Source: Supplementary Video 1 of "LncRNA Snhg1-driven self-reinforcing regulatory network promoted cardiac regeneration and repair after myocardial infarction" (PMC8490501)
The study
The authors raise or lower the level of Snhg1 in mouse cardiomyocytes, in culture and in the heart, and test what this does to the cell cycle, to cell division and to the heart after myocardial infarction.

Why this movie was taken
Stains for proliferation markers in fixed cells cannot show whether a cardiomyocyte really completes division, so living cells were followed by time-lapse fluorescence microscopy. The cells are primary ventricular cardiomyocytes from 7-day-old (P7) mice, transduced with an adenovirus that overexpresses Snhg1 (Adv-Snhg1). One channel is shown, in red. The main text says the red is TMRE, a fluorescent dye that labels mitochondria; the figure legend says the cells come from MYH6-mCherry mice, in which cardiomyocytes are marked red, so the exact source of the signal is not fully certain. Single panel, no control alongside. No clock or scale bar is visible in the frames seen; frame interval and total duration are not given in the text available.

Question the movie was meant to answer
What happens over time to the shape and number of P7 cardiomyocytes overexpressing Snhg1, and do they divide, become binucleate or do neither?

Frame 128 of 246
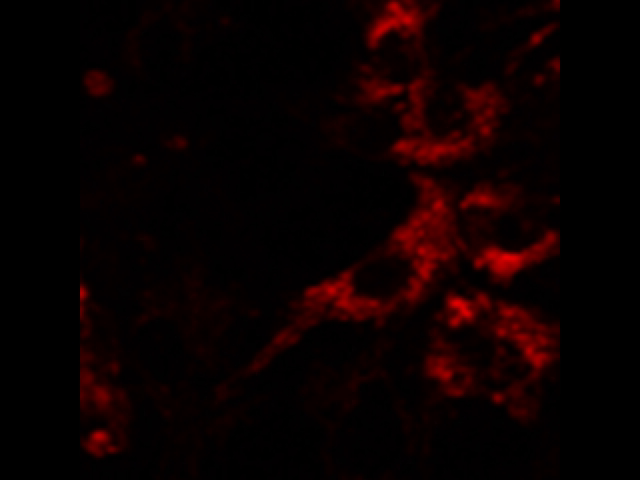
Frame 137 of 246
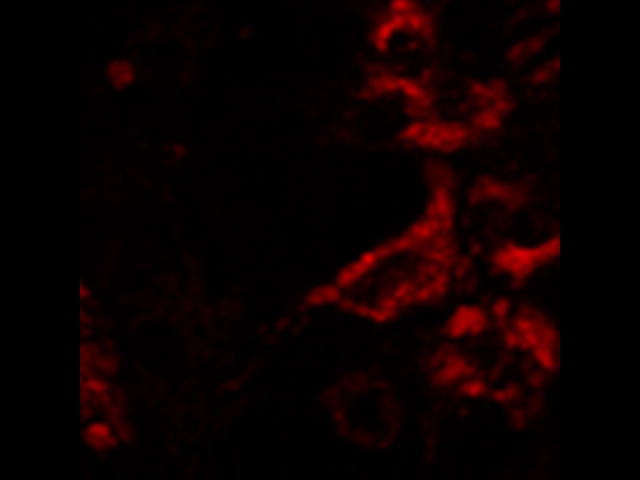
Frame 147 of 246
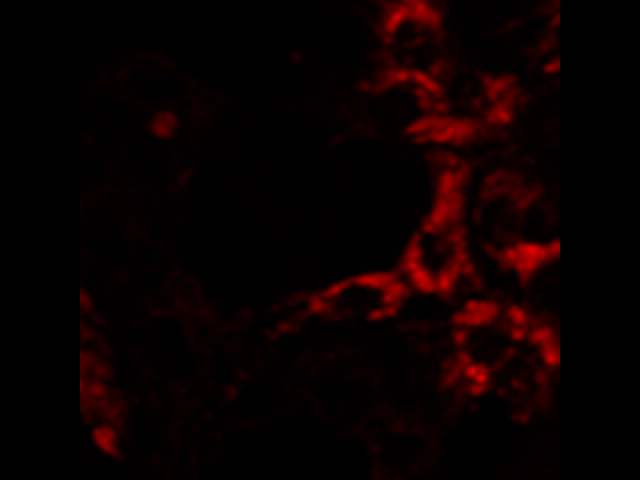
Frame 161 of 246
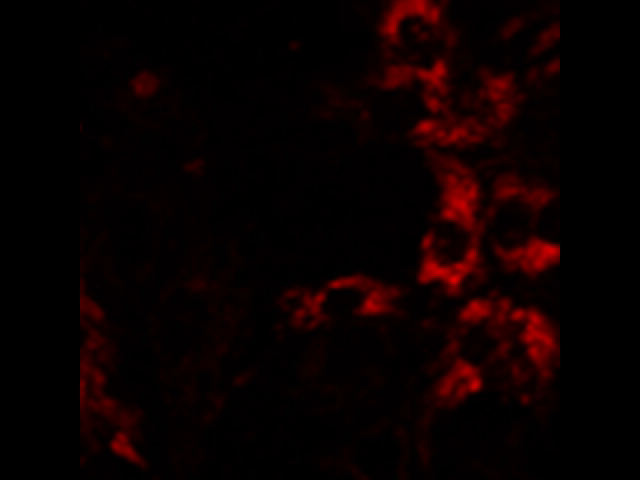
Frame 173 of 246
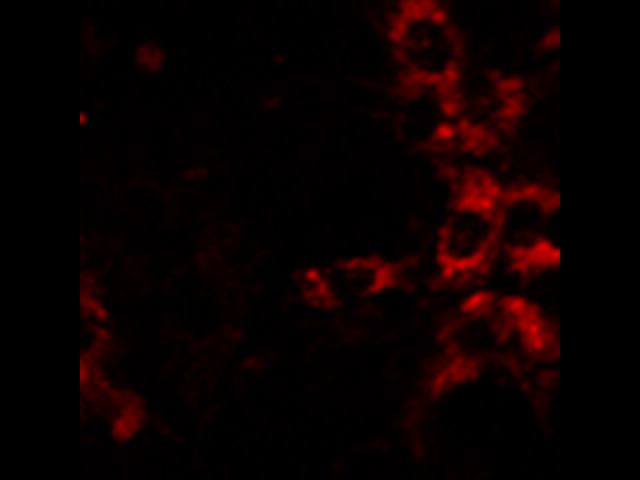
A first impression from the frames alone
Two touching or overlapping cells divide almost in step. The faint cell becomes a ring by frame 137, elongates at 140 and separates into two bodies as the brighter cell loses its void, shows two voids and forms a cleft. No other followed cell clearly divides. In a culture where division should be rare, this is either coincidence or a shared cause, such as a local signal, mechanical release when the arm withdrew, or both cells taking up virus. The movie cannot rank these.

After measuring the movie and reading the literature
Two neighbouring heart-culture cells divide nearly together
In one movie of mouse heart cells, a bright muscle-like cell and a much dimmer cell beside it enter division within a few frames of each other, but this is a single pair, dim cells also divide in the paper's other movies, and chance is the simplest explanation although it was not possible to test it properly.

The decisive test, division times mapped over many fields, cannot be run: across four small movies I identified only five divisions. What follows is one pair in one field.

The first reader saw something real. Below the long-armed bright cell lies a dim, spread cell. Over nine frames it draws in, rounds into a ring with a dark centre (f134-137), stretches into a plate (f139) and becomes two similar bodies about 80 pixels apart (f142), which spread again. That is an ordinary mitosis and separation. The bright cell loses its nuclear void at f130-133, shows two voids by f139-142 and is cut across by f152-154. In the 103 distinct images of the file, mitosis agrees to one or two images, while the dim daughters part four or five images earlier. Minutes are unknown: the stated schedule, the image count and the hour labels of Fig. 2F disagree.

The cause is untested. The premise that division should be rare holds for cardiomyocytes, and the dim cell is probably not one. Its signal matches another dim cell and is several times below the bright cells; the grainy red that spares nuclei looks like TMRE in mitochondria. That identity is inferred, without a marker. The authors report about 80% purity, 7.2% infection of fibroblasts at this dose and no effect of Snhg1 on fibroblast proliferation.

The other movies help only partly. A dim cell splits cleanly in Video 3 with mutant RNA, and one probably splits in Video 4 with control virus. So two of three dim divisions had no visibly dividing bright partner, and neither needed wild-type Snhg1. But the nuclear division the authors report in Video 3 was not timed, and that dim cell was only two to three times dimmer than its neighbour. Of two bright-cell divisions one was paired (Video 2's was not), so the counts do not speak against pairing.

With an assumed one-day cycle, a single named neighbour would match by chance in 0.03-0.16 of fields and any of six dim cells in 0.19-0.65; given one division each, a lag of two images or less has probability 0.047. That is mildly unusual, but the pair was picked afterwards. I hold coincidence at about 75% and a local cue at about 8%.

The paper shows only the bright cell. Nearest known is PMC4558647, where a fibroblast divides in a cardiomyocyte time-lapse; correlated timing is known among kin. What remains new is one anecdote. Live counts here would gain from a cardiomyocyte-specific marker.

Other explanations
1. Local or mechanical cue, e.g. release as the bright arm thinned, about 8%. For: the arm thins at about f126-137 beside the dim cell; timing is close at mitotic entry. Against: a cell rounding at f133 had finished DNA replication hours before (established knowledge), so only a late G2-to-M trigger fits; 2 of 3 dim divisions lack a visibly dividing bright partner. The paper's co-culture found no fibroblast effect on cardiomyocyte proliferation, but used a porous membrane, not contact. Untested here.
2. Both cells driven by virus, about 7%. For: an Adv-Snhg1 well. Against: transduction 48 h before imaging would not set mitosis to within a few images; 1 clear and 1 probable dim division occur with mutant Snhg1 and control virus; low fibroblast infection. Untested: no GFP channel.
3. Sisters or kin with correlated cycles, about 5%. Known in other cells. Against: several-fold signal difference and different form. Ancestry is not visible.
4. Artefact (ghost, bleed-through, focus, splice), about 5%. Against: shape, split axis and daughters' paths differ from the bright cell's, and other cells stay continuous through f130-150.

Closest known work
Nearest: PMC4558647 (passages read): P1 mouse cardiomyocyte time-lapse at 10 min; legend of Fig. 2C describes a cardiomyocyte becoming binucleate with an inset of a fibroblast in typical division. Same: muscle and stromal divisions in one kind of culture. Differs: lineage-marked; no comparison of neighbours' division times in the passages read. What is left as new is only one anecdotal close pair.
PMC13473582 (passages read): divisions in bone marrow stromal colonies are more synchronous than a non-interacting model predicts. Differs: kin within clones, not muscle.
PMC11994457 (passages read): neighbouring labelled cardiomyocytes far above chance in vivo, read as daughters of one division. Differs: fixed tissue, not two mothers.
PMC9160302 (passages read): troponin-driven nuclear marker for cardiomyocyte-only live counts.
PMC5821855: search result only, not opened.

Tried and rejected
Encoder repeats or splices as the source of synchrony: rejected; distinct images were used and stages run smoothly. Ghost of the bright cell: rejected; shapes and split axes differ. Automatic void count: failed its own positive control, not used. Faint ring at upper left (about f104-139) as a third mitosis: rejected, it keeps a wide void and never splits. Lower-right bright cell losing and regaining a void (f49-140): no division established. Measurement against my reading: conditional P(lag <=2 images) = 0.047. Eight literature searches found no report of synchronised division of a cardiomyocyte and a stromal neighbour.

